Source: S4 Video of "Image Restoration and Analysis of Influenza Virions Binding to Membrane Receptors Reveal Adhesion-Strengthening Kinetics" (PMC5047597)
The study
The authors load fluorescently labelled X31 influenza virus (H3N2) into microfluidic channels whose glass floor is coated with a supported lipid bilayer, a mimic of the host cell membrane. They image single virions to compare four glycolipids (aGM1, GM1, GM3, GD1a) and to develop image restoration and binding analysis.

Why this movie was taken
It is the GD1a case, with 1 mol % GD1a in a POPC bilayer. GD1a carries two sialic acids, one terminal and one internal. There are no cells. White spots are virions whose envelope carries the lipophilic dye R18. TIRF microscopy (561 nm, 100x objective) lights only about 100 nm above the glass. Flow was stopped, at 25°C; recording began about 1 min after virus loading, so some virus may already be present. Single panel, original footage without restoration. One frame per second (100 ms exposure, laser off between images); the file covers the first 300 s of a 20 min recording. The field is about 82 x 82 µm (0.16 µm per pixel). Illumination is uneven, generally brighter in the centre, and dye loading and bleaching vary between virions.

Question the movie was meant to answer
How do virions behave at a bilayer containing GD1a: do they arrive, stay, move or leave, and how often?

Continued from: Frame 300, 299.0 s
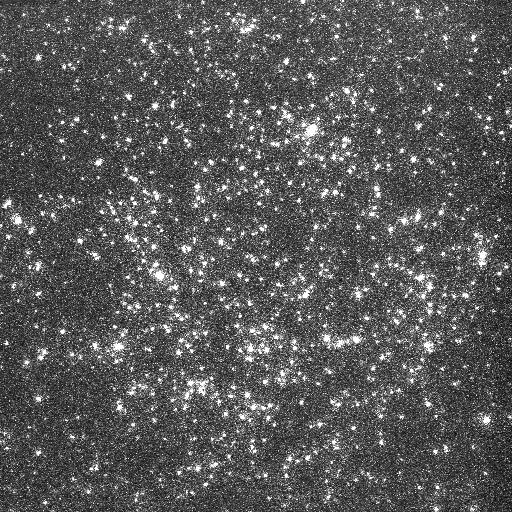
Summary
Influenza HA binds the sialic acids of GD1a weakly (PMC7371231), so a virion needs several contacts to stay, and mobile receptors let it slide while attached. About 650 R18-labelled virions were resolved at 0 s and about 865 at 299 s, with over half the gain by 65 s. Virions formed two populations. Roughly 400 positions at first, and 640 at the end, stayed occupied for most of 20 s; about 60 virions kept their place for essentially the whole recording. The others, a number that hardly grew, slid by up to about 1 µm per second.

Held virions explain the patterns that recurred: the six-member chain beside the stationary bright virion, the oblique line right of centre, the lower-left arc and the ring-like patch. Chains and empty areas were no more frequent than random placement at this density would give, so the movie does not show membrane borders. Two encounters stand out: a second spot joined the large upper-central one from 211 s, and a bright drifting particle met a slow virion near 231 s and stopped.

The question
Virions arrive, stay, move and occasionally leave. Arrival: the total rose, and single virions appeared at empty sites and stayed, for example at 51, 77, 156 and 159 s. Staying: about two in five virions held a place for 20 s early on, and more than half by the end. Moving: about 85% of spots can be accounted for within 1.4 µm after one second, so most change is lateral. Leaving: isolated bright virions vanished between frames only six times in about 4,000 virion-seconds, and fresh ones appeared three times. That suggests residence of order ten minutes, but it rests on few events and on uncrowded virions. Dim, crowded virions still cannot be followed reliably, so full arrival and departure rates remain unknown.

Binding depends strongly on the glycolipid: the aGM1 recording, without sialic acid, shows about ten spots at a time, and GM3 about 45 rising to 125. Differences in virus load could contribute.

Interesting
1. The held population grew by over half while the mobile one did not. Virions may gain HA contacts with time or meet bilayer defects. Confidence in the growth is high, in the cause low. Varying GD1a density over the full 20 min, with photobleaching recovery of the bilayer, would test this.

2. On GM3 nearly all virions were held, whereas on GD1a about half slid. On a fluid bilayer, diffusion falls as a particle binds more receptors (PMC8421089), so GD1a may support fewer or shorter contacts per virion; crowding or bilayer quality could also differ. Confidence is moderate. Tracking at matched virus density, with a labelled lipid, would decide.

3. Virions showed no mass release despite carrying neuraminidase. Elsewhere neuraminidase drives rolling, and release follows only after enough receptor is cut (PMC6107293); some sliding here might be similar, but passive receptor diffusion suffices. Confidence is low. Comparing oseltamivir-treated and untreated virus, at 25 and 37°C, and washing out free virus would separate these.

